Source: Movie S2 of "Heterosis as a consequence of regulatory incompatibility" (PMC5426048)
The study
The authors mate two closely related budding yeasts, Saccharomyces cerevisiae and Saccharomyces paradoxus, and compare the hybrid with its two diploid parents in growth rate, cell-cycle timing, respiration, stress response and sensitivity to losing single gene copies.

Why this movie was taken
It is one of three time-lapse films, one each for S. paradoxus, S. cerevisiae and the hybrid, that accompany the measurements of cell-cycle phases in mothers and daughters. This one is the S. cerevisiae parent; the strain is taken from the caption and file number, as no strain name is printed in the frames. Log-phase cells were seeded on a slab of SD medium with 2% low-melt agarose and kept at 30 °C. Single grey panel, apparently transmitted light, with no fluorescent marker described. Images were taken every 5 min; the printed clock (apparently h:min:s) runs from 0 to 8 h. No scale bar is visible in the frames supplied.

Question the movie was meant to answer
How do S. cerevisiae cells bud and divide over time, and how do mother and daughter cells compare in size and timing?

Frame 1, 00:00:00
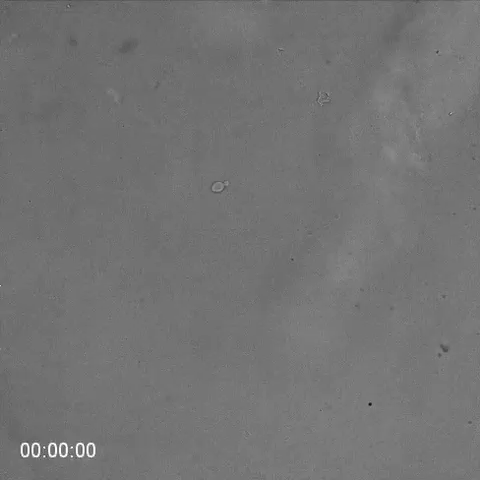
The system is a founder cell of *S. cerevisiae*, probably diploid like the parents in the study, resting on glucose-containing agarose that holds its descendants in place so that a lineage can be followed. Budding yeast divides asymmetrically. In G1 a cell grows until G1 cyclin–Cdk1 inactivates the inhibitor Whi5 and commits it at Start; whether growth acts by diluting Whi5 is debated [PMC9284753]. Cdc42 then polarises actin and secretion to one cortical site within a septin ring, so new wall and membrane go into the bud while the mother barely enlarges. After the nucleus divides across the neck, cytokinesis and septum digestion release a daughter that is usually smaller than its mother. In other work, such daughters spend longer in G1 before budding, both because they are small and because the daughter-specific factors Ace2 and Ash1 raise the size they need for Start [PMC2756959]. The film can test this through bud emergence times and cell sizes, though without a nuclear or septin marker it cannot show mitosis or the exact moment of separation.

At time zero the founder has already passed Start: its oval body carries one small bud near one end, far smaller than the mother. That suggests S phase or soon after, an inference from bud size alone. The bud's position near a pole fits the bipolar pattern of diploids, but one bud cannot establish it. No other clear yeast cell lies nearby, so the colony should descend from this pair.

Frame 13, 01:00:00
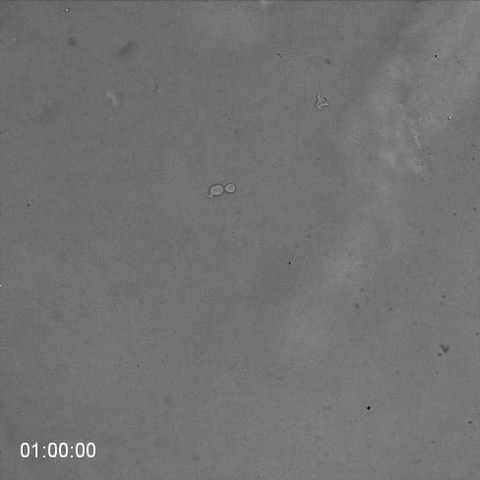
The founder has finished building its first daughter and, by one hour, has already entered its next cycle, while that daughter has not. The bud swelled from a small knob into a nearly round cell, still smaller than its mother, enlarging most obviously in the first half hour. The mother's body barely changed, as expected when polarised secretion sends new wall and membrane into the bud.

Between 50 and 60 minutes a tiny new bud appeared on the mother at the end opposite the daughter. A second bud implies that mitosis and cytokinesis were complete and the mother had passed Start again, although the two cells still touch, so wall separation may be incomplete. Budding at the opposite pole strengthens the diploid, bipolar reading; axially budding haploids normally reuse the site next to the last division.

The unbudded daughter is probably in G1, still growing toward Start: the first sign here of mother–daughter asymmetry in timing.

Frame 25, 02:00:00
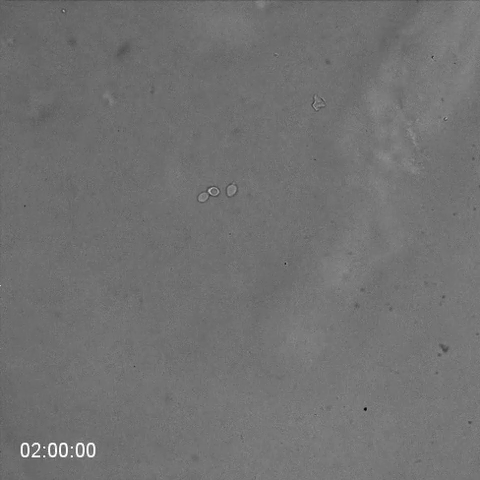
The first daughter spends most of this hour growing in G1, and by two hours it appears to be just starting its first bud. It swells from a small round cell into an oval close to the founder's earlier size, and a tiny point now marks one end. If that point is a bud, the daughter passed Start about an hour after its mother rebudded, which fits a small cell having to grow before Cdk1 overcomes Whi5. A clear gap between them from about 1:30 shows that the septum has been digested.

The mother meanwhile builds its second daughter, which enlarges and still touches it. Its size suggests that mitosis is finished or nearly so, but contact alone cannot show whether cytokinesis is complete.

Between 1:40 and 1:45 the mother collapses: its visible interior loses about a third of its area within five minutes, leaving a bright rim and dark centre that persist. The attached second daughter also contracts at 1:45 but has recovered by 1:50, while the detached first daughter keeps growing. That pattern argues against a change of focus and for sudden loss of water or turgor in the founder; dying yeast elsewhere shrink by about a quarter [PMC8689514]. The bud's brief dip suggests a neck still open, or a local shock that reached both cells. Nothing here reports membrane integrity.

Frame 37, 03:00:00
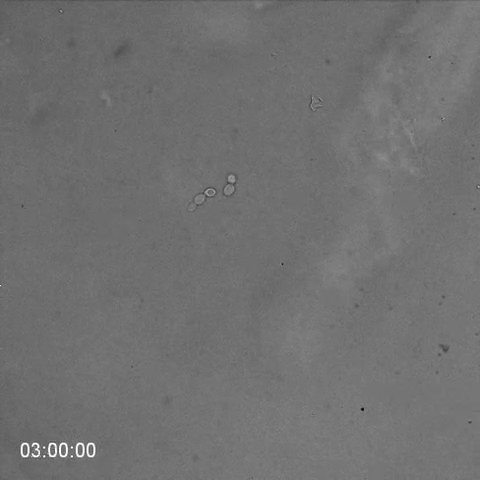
The first daughter spends this hour building its own first bud, confirming that the tiny point at 2:00 marked passage through Start. The bud is distinct by 2:05 and nearly round by 3:00, while the cell beneath it changes little: polarised secretion now feeds the new cell. Mitosis may be under way or finished, but bud size cannot settle this.

The second daughter also enters its first budding cycle. A tiny point at 2:30 is a clear bud by 2:35, about 95–100 minutes after this cell itself emerged, so its cytokinesis from the founder must be complete although they still touch. It buds at the pole away from its mother, as diploid daughters usually do [PMC3577668]. It therefore recovered fully from its brief contraction at 1:45.

The founder shows no new bud, about two hours after its last emerged, although mothers usually rebud before their daughters. It has not regained its former size, and its bright rim and dark centre persist while both daughters bud. Arrest or death now looks likely, though nothing in the movie reports viability.

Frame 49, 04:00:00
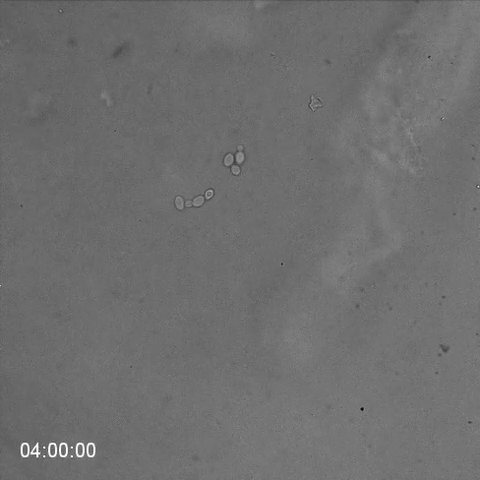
Both of the founder's daughters now behave as mothers and rebud before their own newborns do, repeating the asymmetry in timing. The first daughter shows a new bud by 3:05–3:10, opposite its first and about 65 minutes after that one, so its first cycle through mitosis and cytokinesis is complete. Its newborn enlarges into an oval and buds at about 3:45, roughly 105 minutes after emerging and 35–40 minutes behind its mother, probably because it needed more G1 growth to reach Start.

Between 3:15 and 3:20 the first daughter and its two buds jump about two cell lengths away from the founder, dividing the lineage into two groups while the founder's group holds its place. The newborn then swings alongside its mother, so the septum has probably weakened. Stored growth pressure or a slip on the agarose could drive such a jump; the film does not show which.

The second daughter's first offspring swings free, and at about 3:35 the second daughter rebuds, apparently at the same pole as before, which bipolar diploids can do. The growing bud now sits between it and that offspring, which is large but still unbudded.

The founder remains small, bright-rimmed and budless about three hours after its last bud emerged. This supports arrest or death, though viability is not reported.

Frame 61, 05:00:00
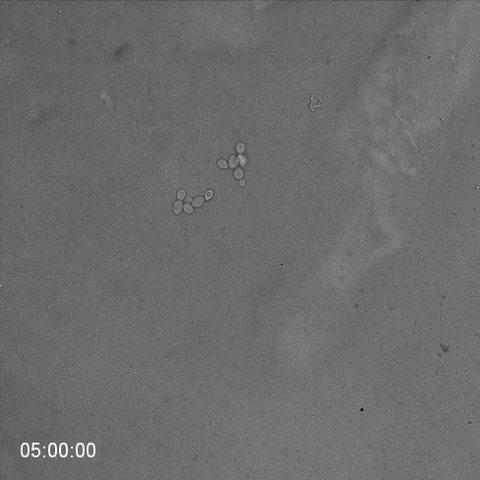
Rebudding across both branches adds four buds this hour, raising the visible bodies from eight to twelve, and mothers still lead their newborns. At 4:05–4:10 the first daughter starts its third bud, about 60 minutes after its last. Its 3:05–3:10 bud grows, then shows its own first bud at 4:35–4:40, roughly 90 minutes after emerging. The second daughter's first offspring buds at 4:10, about 100 minutes after emerging, versus 60–65 minutes between its mother's first two buds. Extra G1 growth before Start probably explains the lag. A point beside the second daughter at 4:40, a small bud by 5:00, is probably its third.

The cell that first budded at 3:45 has built a large bud but brightens from about 4:40 and is blurred by 5:00. Neighbours have probably pushed it out of the focal plane; death is not shown.

The founder keeps its small body and sharp bright rim and remains budless four hours after its last bud emerged. That differs from the blur of its displaced relative, so arrest or death remains the likelier reading.

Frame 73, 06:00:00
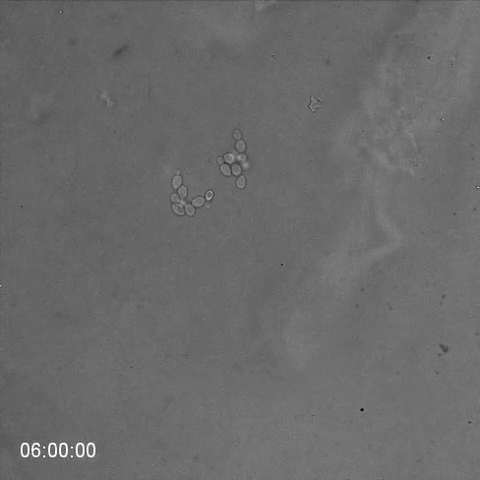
Budding continues in both branches, taking the visible bodies from twelve to about nineteen including small buds, with mothers still ahead of newborns where both can be followed. The second daughter's first offspring rebuds at about 5:30, roughly 80 minutes after its previous bud. That earlier bud shows its own first bud at 5:50–5:55, about 100 minutes after emerging and 20 minutes behind its mother, again consistent with extra G1 growth before Start. The second daughter's probable third bud swells to nearly full size within the hour, and the crowded cells shift apart, with a blurred body, probably stacked, left among them. In the first daughter's branch, new buds appear on two outer cells at 5:35–5:45, about 90 and 115 minutes after those cells emerged.

The first daughter itself turns bright and blurred from 5:10–5:15, then largely regains its outline by 6:00. Such reversal supports displacement from focus, probably by growing neighbours pushing into the third dimension, and could hide a bud of its own.

From 5:55 a small bud sits where the second daughter and founder meet. It probably belongs to the second daughter, about 75 minutes after its last bud, but a founder bud is possible, so the founder's arrest or death is not settled.

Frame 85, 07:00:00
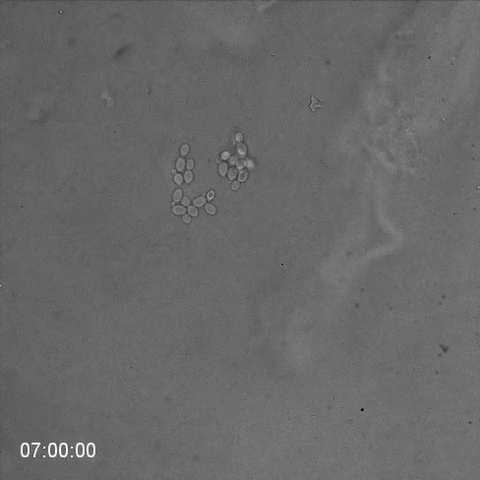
The colony keeps proliferating while its second branch splits apart: visible bodies, including buds, rise from about nineteen to roughly twenty-six. The cell that first budded at 5:50–5:55 feeds a bud that becomes an oval within about 40 minutes. The second daughter's third offspring buds at 6:10–6:15, about 90–95 minutes after emerging and only about 15–20 minutes behind its mother, if the 5:55 bud is hers. Between 6:20 and 6:25 the first pair jumps clear of its relatives. Between 6:45 and 6:50 three bodies join it: the third offspring, its bud and another cell, as the bright, blurred body at the branch's crowded centre disappears. Septum digestion probably freed neighbours, and stored growth pressure then let stacked cells slide into one layer. The extra in-focus cell is therefore probably an unstacked one, not a birth.

New buds appear low in this branch at about 6:20, in its crowded middle at 6:25–6:30, and on both halves at about 6:55. In the first daughter's branch an outer cell buds at about 6:20, roughly 105 minutes after emerging, but overlap hides several lineages, so mother–daughter timing is less secure there.

The bud between second daughter and founder reaches nearly full size, yet touches both, leaving its mother unresolved. The founder itself stays small and bright-rimmed, so its arrest or death remains unproven.

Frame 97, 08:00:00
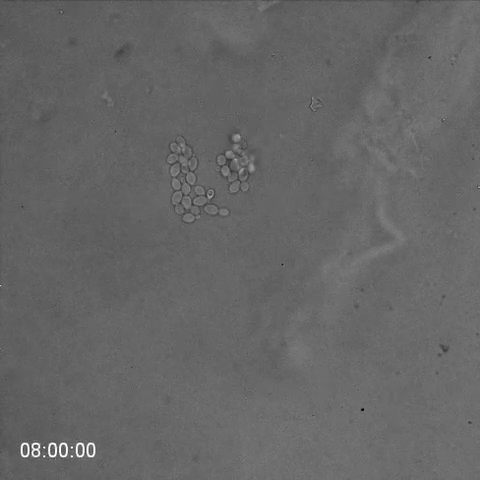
The colony is still proliferating roughly exponentially, with no clear slowing: visible bodies, including buds, rise from about twenty-six to roughly thirty-seven. By 7:05 one cell and its small bud leave the lower half of the second branch and join the upper half, whose cells rearrange outward. That is probably growth pressure moving cells, not a birth. The bud enlarges into the gap, two new buds appear low in this branch at about 7:30–7:35, and by 7:40 the halves have rejoined.

The cell that emerged at 5:55 starts its own bud at about 7:15, about 80 minutes on. It stays beside the second daughter while the founder sits apart, so the second daughter is now its likelier mother. A new bud beside the second daughter, first visible at 7:05, is probably hers, about 70 minutes after that cell emerged. If so, the mother's lead is only about ten minutes here, and this newborn was already close to its mother's size.

Stacking in the first daughter's branch hides pedigrees, although buds emerge low in it at 7:00–7:05 and 7:20 and enlarge steadily, still smaller than their neighbours at 8:00. The founder remains small, with no bud clearly attributable to it since its second at 0:55; arrest or death is likely but unproven.

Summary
Budding yeast grows asymmetrically. After a cell commits at Start, Cdc42-directed secretion builds a bud, and mitosis and cytokinesis then produce a daughter that is usually smaller than its mother. The founder began with a small bud, rebudded at about 0:55 and gave two daughters. The first budded at about 2:00 and the second at 2:30–2:35. Each became a mother, rebudding before its own newborns wherever both could be followed, and their branches formed two microcolonies after the first daughter's group jumped away at 3:15–3:20. Visible bodies, including buds, rose from 2 at the start to 8 at 4:00, about 19 at 6:00 and about 37 at 8:00. Growth was roughly exponential, doubling about every 100–110 minutes after 4:00. Overlap limits these counts, so mild late slowing cannot be excluded. Septum digestion probably freed cells and growth pressure probably rearranged them, most clearly when the second branch split after 6:20 and rejoined by 7:40. The founder collapsed between 1:40 and 1:45 and never clearly budded again.

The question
The movie answers partly. Buds take most of the new growth while mother bodies barely enlarge, and newborns are usually smaller: at 0:55 the first daughter covered about two thirds of the founder's area. Traceable mothers rebudded about 60–80 minutes after their previous bud emerged. The first daughter took at least two hours from emerging to its own first bud, and later newborns about 80–115 minutes, consistent with longer G1 growth before Start. The clearest frames are 1:00–2:00, when the founder has rebudded and its daughter has not, and 3:05–4:40. The mother's lead was only about ten minutes near 7:05–7:15, where parentage was uncertain. One lineage, 5-minute sampling, stacking and no nuclear or septin marker prevent precise phase lengths. This film alone cannot compare the hybrid with its parents.

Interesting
1. The founder lost about a third of its visible area within five minutes, while its attached bud contracted and recovered and its detached daughter was unaffected. The bud then proliferated. Shrinkage of this order accompanies yeast death elsewhere [PMC8689514], so death is likely, but cause and viability are unknown. A vital dye, a cytoplasmic marker to show whether the neck was open, and many founders would test this.

2. The mother's lead over her newborn shortened through the film: about 65 minutes for the founder's second bud, 30–40 minutes in the next divisions, then 20, about 15 and about 10 minutes after 5:30. Later newborns also tended to be larger relative to their mothers, about 0.75–0.9 of her area, so larger birth size or adaptation to the slab might explain it. Confidence is low: cells are few, and most late cases come from one mother. Measuring birth volume and Whi5 nuclear exit, on fresh and pre-conditioned slabs, would separate these.

3. The second branch spread mainly as a flat double row, whereas the first stacked. The difference is clear at 8:00, but its cause is not. Bud-site choice may contribute, since the first daughter switched poles for its second bud while the second daughter seemingly reused one. Slab confinement or slow septum separation could also explain it. Bud-scar staining, z-stacks, and *bud8*, *bud9* or *cts1* mutants would test these.

